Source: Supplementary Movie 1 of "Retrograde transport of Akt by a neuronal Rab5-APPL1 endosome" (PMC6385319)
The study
The authors grow primary mouse hippocampal neurons in microfluidic chambers that separate axons from cell bodies, with BDNF on the axon side. They film fluorescently tagged endosomal proteins and track endosome movement in axons.

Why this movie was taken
It belongs to the description of endosomes carrying APPL1, a Rab5 effector and adaptor for the kinase Akt. The single grey channel is most likely mCherry-APPL1, expressed from a lentivirus, at about day 15 in culture; the file does not label the channel, and the text also cites this movie when discussing neurons co-expressing GFP-Akt1. It is probably the version before cytoplasmic background was subtracted, to be compared with Supplementary Movie 2; this is not stated outright. One panel, spinning-disc microscopy, 100x objective. The side on which the cell bodies lie is not marked. Scale bar 5 µm. The printed clock runs from 0 to 4 min 28 s, about 0.9 s per distinct frame (the methods say 2 to 4 frames per second).

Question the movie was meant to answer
Do labelled structures in the axon move, and if so in which direction, how far and how fast?

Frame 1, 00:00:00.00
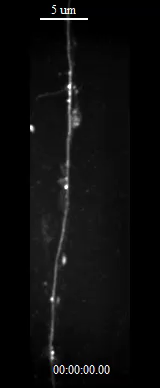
A single axon, probably expressing mCherry-APPL1, crosses the field, kept apart from its cell body by the microfluidic chamber and bathed in BDNF. APPL1 is a soluble adaptor that cycles between cytosol and membrane: its BAR and PH domains bind curved endosomal membrane and Rab5 recruits it, so a punctum would report a local cluster on an early endosome. In other work, BDNF-activated TrkB is internalised into such endosomes, where APPL1 can hold Akt close to the receptor; dynein then hauls signalling endosomes along microtubules toward the soma, while kinesins drive outward traffic.

Here the axon holds both pools. Continuous signal along the shaft fits cytosolic APPL1, and discrete bright spots, some nearly touching, fit endosomes or unresolved groups of them. The brightest cluster sits where a faint thin process meets the shaft, perhaps a collateral branch point or a bouton where carriers pause, though a crossing neurite is possible. Patches beside the shaft may belong to other neurites or debris, so they should not be counted as axonal cargo.

One frame cannot tell anchored endosomes from travelling ones. The film will test that, but with the soma side unmarked, direction cannot yet be called retrograde or anterograde.

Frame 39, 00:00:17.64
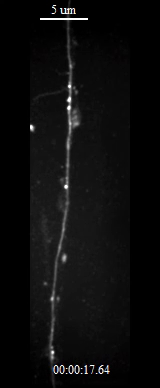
Endosomes in this axon differ in motility: most stay put while a few make short, rapid runs. One punctum runs into the cluster at the side process from just before it, arriving by about 5 s. The punctum in the middle of the cluster then leaves between about 6 and 9 s, while the one at the junction remains. Afterwards the next site is larger and brighter, with a new punctum beyond it, about 1.5 µm from where the middle one began. Either one carrier passed its neighbour, or it arrived and displaced the neighbour onward. That gives roughly 0.5 µm/s, too directed for simple diffusion and compatible with microtubule motors. The pair then barely moves, suggesting a pause or tethering.

A fainter endosome between this cluster and mid-shaft runs the opposite way, about 3 µm at 0.9 µm/s by 5.5 s, then pauses. It meets another faint spot near 10 s, and after 15 s one of them sets off in the forward direction at about 0.7 µm/s. Either one cargo reversed by swapping motor dominance, or two crossed. The bright mid-shaft punctum and those at the far end hold position, so these probably are anchored or lack engaged motors. Without the soma side, neither direction can be assigned to dynein or kinesin.

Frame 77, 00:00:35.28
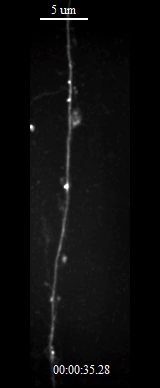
The endosome that stopped about 17 s ago has resumed transport, which makes its halt a pause rather than permanent anchoring. The leading punctum of the stalled pair leaves at about 22 s, while its neighbour stays, and it can be followed to the mid-shaft endosome by about 34 s. It covers 8 µm in 12 s, near 0.7 µm/s, in the same direction as the earlier run, as expected for motor-driven transport on microtubules.

A second small carrier, the faint one already under way before 18 s, gets there first: it pauses at about 21–25 s some 2 µm short, then reaches the mid-shaft site by 27 s. Two arrivals therefore make the mid-shaft punctum larger and brighter. They could have docked beside the resident endosome or fused with it; these are unresolved here.

The junction punctum shifts about 0.5 µm the opposite way near 20 s, briefly leaving a dimmer spot behind, perhaps as two components separate. The remaining pair member loses one lobe, by departure, APPL1 loss or a focus change. The far-end puncta stay put, and transport polarity remains unassigned.

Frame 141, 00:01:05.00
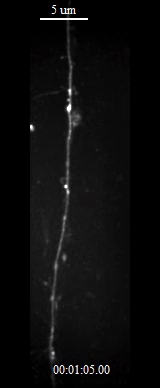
The axon now imports a much larger APPL1-rich carrier, probably a big endosome or several moving as one, in the same direction as the longer earlier runs. Entering at about 40 s, it travels at roughly 0.8 µm/s, slows to about 0.25 µm/s as it meets the junction punctum at 50–54 s, and has almost stopped just beyond the cluster from 57 to 65 s. Crowding or tethering there could stall its motors. Before it arrives, at about 41 s, the next resident dims as a small punctum appears 0.7 µm nearer the junction, perhaps by splitting. As the carrier passes, the junction punctum leaves its own site and that small punctum becomes bright, so the two probably joined.

At mid-shaft, the enlarged cluster resolves into two held puncta and a small departing one. That one hops onward between pauses, averaging about 0.2 µm/s, then runs at over 1 µm/s after 63 s. This favours temporary docking over lasting fusion, though fusion followed by fission remains possible.

A faint endosome meanwhile runs the opposite way from the far end, about 13 µm in 8–9 s, near 1.6 µm/s, and crosses the departing punctum at about 63 s. Such speed needs motors, and the axon clearly carries traffic in both directions. The far-end puncta stay anchored.

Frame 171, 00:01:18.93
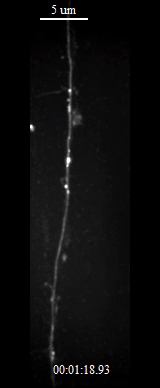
The large APPL1-rich carrier has resumed its run, so its near-halt beside the side process was a pause. It covers about 5.5 µm in 14 s, still in the same direction, but as bursts and stops: about 0.6 µm/s until 70 s, nearly still until 74 s, a jump of about 1 µm, nearly still again until 78 s, then fast. Both stops fall where a small stationary punctum sits, so contact, shared tethers or local crowding may hold it briefly. Ends of individual microtubules are another known cause of repeated pausing (worm axons, PMC7873188). Both puncta remain in place behind it, so the small endosomes are neither swept along nor detectably absorbed.

The fast faint endosome resumes its backward run after a stop of 1–2 s beyond mid-shaft. It meets the large carrier at about 70 s, where glare hides it, and a similar faint spot emerges on the other side and continues past the side process by 74 s; probably they passed on different microtubules. The small carrier beyond mid-shaft runs the other way at about 1.3 µm/s until 68 s, then more slowly to the far-end group by about 77 s.

Dimmer puncta persist where the large carrier paused; one may be shed material or a resident its glare had hidden. The two mid-shaft endosomes hold position.

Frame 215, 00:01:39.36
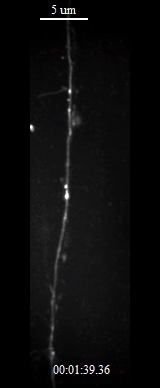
The large APPL1-rich carrier keeps going but more slowly, passing the first of the two held mid-shaft endosomes. It covers about 3.5 µm in 20 s, always in the same direction: it halts from about 80 to 85 s at another small stationary punctum, jumps about 1 µm, then creeps at 0.1–0.15 µm/s while it overlaps the first resident around 89–96 s. By 99 s that resident is distinct again at its original site, with the carrier about 1 µm beyond. This favours passing over lasting fusion, although exchange of material during contact would be hidden. The resident probably sits on a separate tether or track, while close packing in the thin shaft may add drag to the carrier's motors.

A small punctum runs ahead of the carrier between about 93 and 98 s and stops some 2.5 µm farther on. It could be the second resident, pushed or released by the contact, or a piece of the carrier.

Near the side process, one of the two puncta left behind sets off in the same direction at 87–94 s, covers about 2.5 µm at 0.4 µm/s and stops. What had looked like a dimming pair is therefore partly a departure. The junction and far-end puncta stay in place, though the far-end ones are fading, as the shaft does to a lesser degree, so bleaching probably contributes.

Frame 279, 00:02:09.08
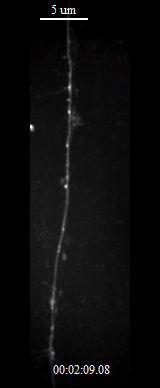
The large APPL1-rich carrier breaks free of mid-shaft and accelerates in the same direction, from about 0.4 µm/s to nearly 1 µm/s between 104 and 108 s, consistent with motors pulling under less drag. It passes the punctum that had run ahead, pauses at 108–111 s, runs another 3.5 µm at about 1 µm/s, holds from 115 to 127 s, then sets off again. The first mid-shaft resident stays in place; the second is missing from its site.

The carrier can be followed throughout, but its APPL1 signal falls by roughly half between about 104 and 112 s, as a new punctum stays behind on its path. It probably shed part of itself there, though lost APPL1 or defocus could add to the dimming.

That new punctum and the one that ran ahead come together at about 122 s. One endosome then leaves the meeting point backward, covering over 4 µm at about 0.7 µm/s and passing the anchored mid-shaft resident without stopping, while another stays. This is a clear reversal of traffic, so opposing motor classes are probably available to these endosomes.

Near the side process a small punctum shifts back and forth by a few tenths of a micrometre. The endosome that had stopped between there and mid-shaft moves on about 1.2 µm at 112–117 s and stops again.

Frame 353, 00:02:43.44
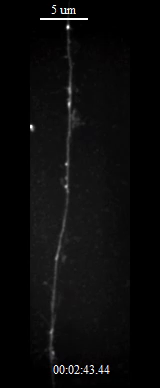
Transport in the axon is now mostly stop-and-go, with several moves against the prevailing direction. Near the far end, the large carrier, now much dimmer, stops at about 131 s, holds until 150 s, advances about 1.3 µm in under 2 s, rests, and moves 1 µm more by 158 s. It loses about half its signal again as it leaves, perhaps by shedding material.

As it moves on, a faint endosome runs the other way from the same region: about 11 µm between 154 and 163 s, at 1.3–1.7 µm/s while moving, reaching mid-shaft. It is much faster and fainter than the large carriers, which suggests a different cargo class or motor set.

The endosome that turned back past mid-shaft stops by 131 s, hops farther back by 143 s to meet the recent arrival there, and by 147 s a bright punctum sits about 1.3 µm forward again. The two probably met and moved or merged together.

Just beyond the side process, a long-stationary punctum shifts about 0.8 µm backward at 149–151 s, then holds. Axonal microtubules are known to share one polarity, so an active step this way would need the opposite motor class; recoil of a tether could also do it. APPL1 signal briefly extends into the side process base, supporting a true branch. Another bright carrier enters by 140 s and stalls by about 150 s. The mid-shaft resident stays anchored.

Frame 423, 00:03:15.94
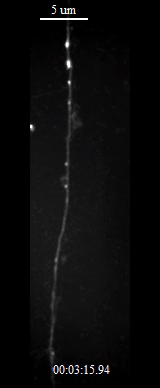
The axon now receives a second large APPL1-rich carrier, and the endosome stalled since about 150 s moves again. The newcomer enters by about 174 s, reaches the stalled one by 178 s, and the overlapping pair barely moves until 187 s. They then advance at about 0.25 µm/s until 194 s, when one springs about 2 µm ahead in roughly 2 s and the other nearly stops. Which leads is unclear, as is whether they exchanged membrane, but separation argues against lasting fusion. Motors on the newcomer may have pulled its neighbour free of a tether.

The fast faint endosome, after pausing at mid-shaft at 163–165 s, runs on against the prevailing direction, about 15 µm by 177 s and up to 1.9 µm/s. It passes the side process and reaches the large pair, where glare hides it. Its whole path is about 27 µm, so long runs occur both ways.

Near the side process, the punctum just beyond the junction splits at about 182 s. One part probably goes backward about 2 µm by 188 s, with a stop of several seconds, to join the junction punctum, which brightens as the source dims. This stepwise, longer move favours motor transport over tether recoil.

Both mid-shaft endosomes remain anchored. The first large carrier creeps on at about 0.1 µm/s, passing the far-end puncta and moving beyond them by about 190 s.

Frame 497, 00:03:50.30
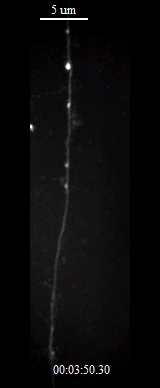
The two large APPL1-rich carriers come together again, the trailing one catching up with its stalled partner. The leader moves only about 0.3 µm by 202 s and then stops, probably tethered or without engaged motors. The trailing carrier starts again at about 204 s and closes a 2 µm gap in the prevailing direction, at roughly 0.15 µm/s until 212 s and 0.05–0.1 µm/s after that. The two overlap as one elongated body by 219 s, which becomes compact by 230 s. This could be fusion, but this pair has overlapped and separated before, so tight packing remains possible; the saturated signal cannot show whether their APPL1 adds up.

The junction punctum holds until about 212 s, then leaves in the forward direction in two steps. It has gone by 225 s, as the next punctum, about 2.3 µm from where it began, brightens. It probably joined that neighbour, so this endosomal material can travel both ways, as a cargo with opposing motors would.

Another small endosome enters the field at about 213 s and stalls by 216 s, over 3 µm behind the large pair. The mid-shaft endosomes remain anchored.

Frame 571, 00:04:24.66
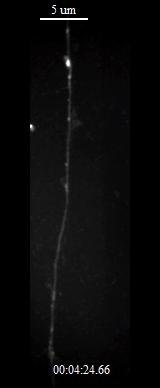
The APPL1-rich endosomes now move mostly against the prevailing direction. The merged large carriers hold until 236 s, creep back about 0.5 µm by 253 s, then stretch. At 259 s the brighter part lies about 1 µm back with a dimmer lobe on its forward side; by 264 s brightness has returned to the forward part. Two components tugged by opposing motors would fit, so the compact form at 230 s was probably close packing rather than complete fusion, although a deforming single endosome is possible.

The punctum beyond the side process apparently splits between 236 and 242 s. One part runs back past the process at roughly 0.3 µm/s, slows, pauses until about 260 s, then resumes, covering about 3 µm in all. A dimmer part settles about 1.3 µm forward. This is the longest backward move yet by one of the brighter endosomes here, and it strengthens the case for motor transport over tether recoil. A very faint spot also seems to run backward from near the far end at about 1.7 µm/s from 244 to 249 s, perhaps reappearing before the side process at 255–258 s, but this track is broken and only tentative.

Both mid-shaft endosomes lose some 40–50% of their signal in place while the shaft loses about 20%, so bleaching alone seems insufficient; APPL1 release or defocus could add to it. Without the soma side, polarity remains unassigned.

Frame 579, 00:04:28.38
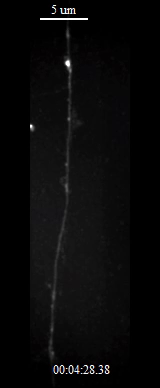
The small APPL1-rich endosome that had run back past the side process makes one more backward hop, toward the two large carriers. It holds its site until about 266 s, dims there as signal spreads along the shaft ahead, and by about 268 s a punctum sits roughly 0.7 µm closer, against the carriers' edge. If this is the same endosome, it moved at about 0.4–0.7 µm/s, and pausing then hopping again the same way fits intermittent motor engagement better than tether recoil. Contact does not show fusion, since the two signals stay distinguishable.

The large carriers stall, with the dimmer lobe still behind the brighter body, so their tug has produced no net transport. The mid-shaft endosomes remain dim but in place.

Over the film, then, the bright APPL1 endosomes are mostly anchored or stop-and-go, with a net drift in one direction and shorter reversals. A few faint ones run much faster, and the longest fast runs go the opposite way for up to about 30 µm. The axon therefore carries APPL1 traffic both ways, perhaps as different classes of endosome. Without the soma side, neither direction can be called retrograde.

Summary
APPL1 is a cytosolic adaptor that Rab5 recruits to early endosomes, so bright puncta on this axon's diffusely labelled shaft probably mark endosomes that motors haul along microtubules. Most small endosomes stayed anchored or paused for long periods; a few ran up to 8 µm from 6 to 34 s. At about 40 s a large APPL1-rich carrier entered. It nearly stopped beside the side process at 57–65 s, went on in bursts and stops, slowed past a mid-shaft endosome that kept its place (89–99 s), ran at up to 1 µm/s, lost about half its signal at 104–112 s as a punctum stayed behind, and crept past the far-end group by about 190 s. Two more bright carriers entered by 140 and 174 s, overlapped from 178 s, separated by 196 s, and met again by 219 s. Faint endosomes ran fast against this drift at 55–74 s and 154–177 s, and small ones near the side process moved backward from 149 s. By 268 s the large carriers had stalled and the mid-shaft endosomes had dimmed. Motors, tethers and local crowding probably together set this traffic.

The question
Partly answered. Labelled structures clearly move, both ways. The first large carrier covered about 22 µm between 45 and 109 s, about 0.35 µm/s including stops and 0.6–1 µm/s within bursts, and about 35 µm by 182 s. Bright carriers made their long runs in this direction. Faint endosomes ran the other way for about 31 µm (55–74 s) and 27 µm (154–177 s), at 1.2–1.9 µm/s; the first passes through the large carrier's glare, so its two halves are joined by inference. Brighter endosomes reversed over shorter distances, 0.7 to about 5 µm (the longest at 122–131 s). Because the soma side is unmarked, neither direction can be called retrograde or anterograde. Crossings, overlaps and fading leave several identities inferred, and one axon gives no population values.

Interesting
First, the axon seems to carry two kinds of APPL1 traffic: bright, slow, stop-and-go carriers that drift one way, and faint, fast ones whose longest runs go the other way. They may differ in motors, size or cargo. The difference in speed and direction is clear for two faint runners only; marking the soma side and filming many axons with a dynein inhibitor and a second cargo label would test it.

Second, the large carrier repeatedly stops where a small stationary endosome sits (70–74, 75–78, 80–85 and 89–96 s), yet leaves most of them in place, and other endosomes stop, split or reverse near the side process. Shared tethers, crowding or microtubule ends, a known cause of pauses in worm axons (PMC7873188), could explain this. Some stops (115–127 and 131–150 s) have no obvious resident. Imaging microtubule ends and actin with the cargo would separate these, and two-colour or photoactivated cargo would show any exchange during contact.

Third, the mid-shaft endosomes dim in place late in the film, by about 40–50% while the shaft loses about 20%. They might release APPL1 while maturing, as early endosomes do in other cells when PI3P builds up (PMC10397212). My confidence is low, since the whole axon fades by more than half over the film and defocus could contribute. Co-imaging a PI3P or EEA1 marker with a stable membrane label and a bleaching control would separate these.

